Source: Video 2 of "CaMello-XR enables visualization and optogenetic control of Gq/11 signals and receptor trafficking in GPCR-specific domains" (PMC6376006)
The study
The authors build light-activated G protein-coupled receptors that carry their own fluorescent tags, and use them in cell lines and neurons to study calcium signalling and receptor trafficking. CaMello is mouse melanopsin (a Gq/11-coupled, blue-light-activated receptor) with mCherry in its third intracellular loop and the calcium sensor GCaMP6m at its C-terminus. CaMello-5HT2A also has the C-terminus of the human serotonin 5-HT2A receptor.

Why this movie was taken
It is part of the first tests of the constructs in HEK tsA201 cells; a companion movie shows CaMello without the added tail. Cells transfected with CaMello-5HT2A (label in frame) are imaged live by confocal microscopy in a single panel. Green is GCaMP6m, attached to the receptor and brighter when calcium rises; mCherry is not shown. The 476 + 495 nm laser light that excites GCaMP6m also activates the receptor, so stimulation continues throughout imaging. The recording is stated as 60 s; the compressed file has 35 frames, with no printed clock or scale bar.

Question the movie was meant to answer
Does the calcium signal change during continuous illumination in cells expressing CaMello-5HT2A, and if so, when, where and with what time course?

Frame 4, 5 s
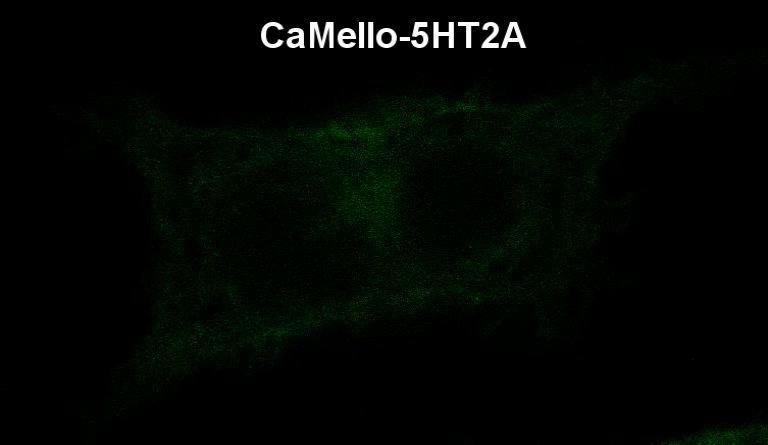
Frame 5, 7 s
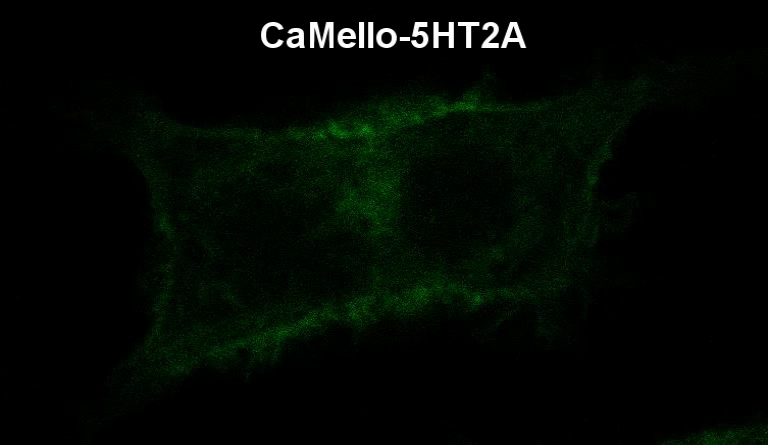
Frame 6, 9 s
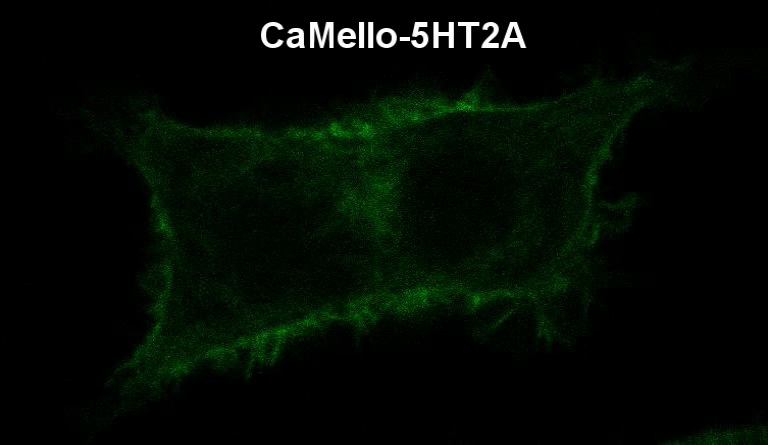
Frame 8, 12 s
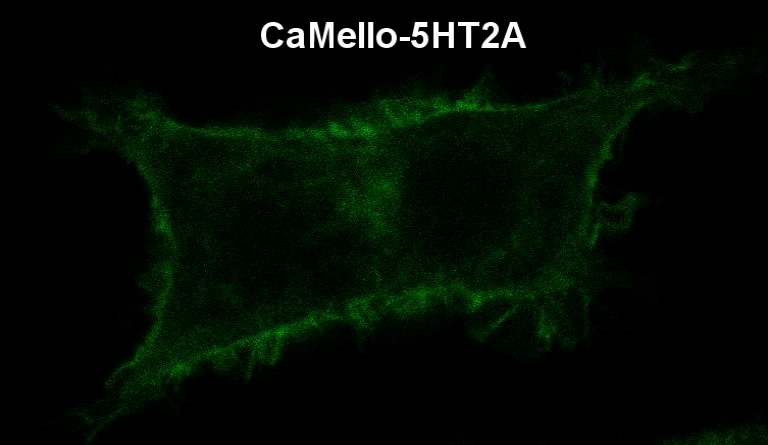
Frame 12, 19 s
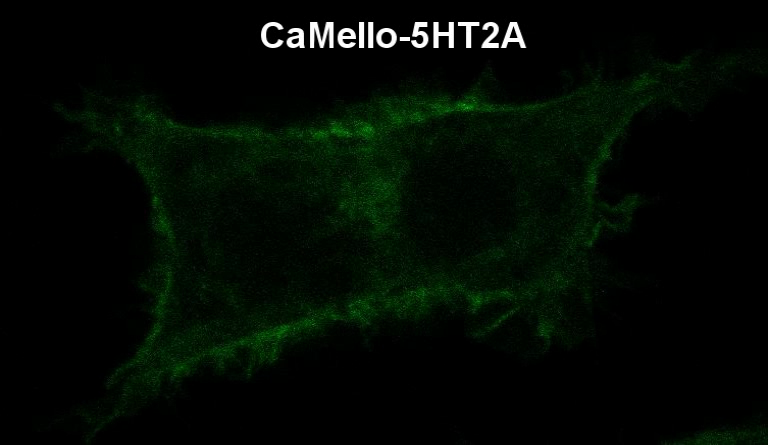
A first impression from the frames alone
The response is nested in time: the interior turns on first and fades last, while the processes turn on last and fade first. Seen: GCaMP6m is half-risen between the nuclei at about 6 s, at the side margins at about 7.5 s and in the processes at 9 to 9.5 s. The processes then ebb from about 14 s. By 23 s they have lost about a third and the side margins 25 to 30%, but the interior only about a tenth. Inference: a simple wave moving outward would tend to make the centre fall first as well. Nested timing instead fits one cell-wide calcium waveform read through regions that differ in effective threshold: sensor near saturation inside, a dark display cut-off in faint processes, or stronger clearance where membrane is large relative to volume. A focus excursion toward the substrate and back would give the same nesting. This weakens the centre-to-edge spread as the default reading, although spread followed by fast peripheral clearance still fits.

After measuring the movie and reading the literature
Calcium reaches cell arms late; middle fades slowest
In the one cell that can be scored, the calcium signal brightens about three seconds later in its three thin corner arms than in its middle, then all parts begin to dim almost together with the middle dimming somewhat more slowly; this looks like an ordinary spread into the arms, and it was seen in no other movie.

The limits come first. This is one response in one HEK cell, sampled every 1.76 s, without the receptor channel. None of the four other movies opened repeats the pattern, and the cause cannot be tested.

What is seen is a delay. The cytoplasm between the nuclei reaches half its rise at 5.8 s, the margins at 6.4-7.6 s and the three corner processes at 8.6-9.5 s. The order follows distance rather than brightness, and the brightest process pixels, hardly touched by the black cut-off, are as late.

The fall is less striking. Every region holds a plateau and most cross the first fifth of the decline at 19-20 s; processes do not ebb from 14 s. The interior seems to linger partly because all regions settle well above their starting level, which matters more where the total rise is only 2.5-fold. Against each region's own late level, half-fall is 24.7 s inside and 21.4-22.6 s in the processes. Nesting of 2-3 s remains, and it is not strict at the edge.

The first reader preferred one cell-wide waveform seen through different thresholds. For the processes this fails: with the interior at 0.86, the upper-left process is at 0.17 going up and 0.86 coming down, and models with delays fit better under all three offset assumptions. For the cell body it survives: with the processes and filaments left out, a shared waveform with a slow offset fits interior, nuclei and margins as well as delays do. I therefore withdraw any claim that a front is shown crossing the body. The fitted lag of the processes, 0.9-2.3 s, is also smaller than the raw lag.

The best reading is a calcium rise that fills the body first and spreads into the arms, followed by somewhat faster recovery there. Diffusion, regenerative release and surface-to-volume clearance are inferred. A focus excursion is unlikely because nuclear side edges stay put, though an automatic lower-edge tracker moved, probably because it locked onto the brightening margin. Internalisation is a poor cause of the faster edge fall, because the edge keeps its resting signal relative to the middle.

In CaMello cells (Video 1) interior and rim differ by less than half a frame, rim first in one of four. The paper gives whole-cell HEK traces only and describes spread toward the soma in neurons. The nearest opened work compares centre and edge in HEK cells after IP3 release. What is left is a single-cell timing detail of a known kind of signal.

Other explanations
(a) One cell-wide waveform with region-specific response curves and no delay anywhere: about 15%. For: fits interior and margins without delay; the interior is flat by 9 s, as if near sensor maximum. Against: fails for the processes (largest error 0.27; 0.16 with slow offset) and leaves open loops.
(b) Dark display cut-off in faint processes as main cause: under 5%. For: 36-71% of process pixels are zero at baseline. Against: bright-pixel subsets and simulated clipping.
(c) Focus excursion out and back: about 8%. For: fine pattern at peak differs from late frames (r 0.53-0.57); the automatic lower edge of the right nucleus jumps from about 259 to 285-287 in frames 5-12, and margin peaks appear only when bright. I read these as trackers locking on the brightening margin, unproven. Against: side edges of the right nucleus stay at x 398-399 and 514-519 and the outer left edge at 153-156; in-plane drift about 1 px; frame 5 (bright centre, dark processes) has no counterpart on the fall.
(d) Receptor internalisation making the edge fall faster: about 10%. For: source paper's cause of the whole-cell decline. Against: margins and processes end at 1.5-2.6x F0, interior at 1.4x; not decisive without mCherry.
(e) Optical mixing (20x/0.7 NA) and an intracellular receptor pool slowing the interior's apparent fall: about 40% as contributor; it does not give the process delay.
(f) Encoder or laser step at frame 4: likely adds to the shared offset; cannot be separated from the start of the real rise.

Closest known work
PMC7253181 (opened, passages) is nearest: IP3-evoked global calcium rises in HEK cells measured in central and peripheral regions. Same: cell type, pathway, centre-versus-edge comparison. Differs: cytosolic dye, rises under 1 s, puffs on average stronger at the periphery, no process lag or nested fall in the passages read. What is left as new is only the timing in one light-stimulated cell.
PMC6376006 (source, opened): same cell, whole-cell trace only.
PMC4957432 (opened, passages): model of perinuclear calcium; background.
PMC8302619 (abstract only): IP3 receptors tethered beneath the plasma membrane license signals; would suggest an edge origin.
PMC1885971 (abstract only): calcium spread inward with a delay in snail neurones; opposite direction.
Centre-to-edge waves and faster recovery in thin parts are established in my background knowledge; the ten searches cover titles and abstracts only.

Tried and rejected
Clipping and brightness: rejected as main cause. Line scan (a check and matched rows): cannot explain the upper-left lag behind the top margin. Static shared waveform for all 13 regions: rejected; for the 8 body regions: NOT rejected, which made me drop the claim that a front crosses the body. Focus: not supported, with the adverse tracker results listed under rivals. Baseline choice: explains part of the interior's late fade. Half-fall to own plateau by 12-px blocks is noisy (rho with distance -0.38; partly row-dependent, rho -0.33); ring averages keep the order (rise 6.3 to 8.4 s, fall 24.8 to 21.4 s from centre outward). Fitted delay depends on the offset assumption (0.9-2.3 s).

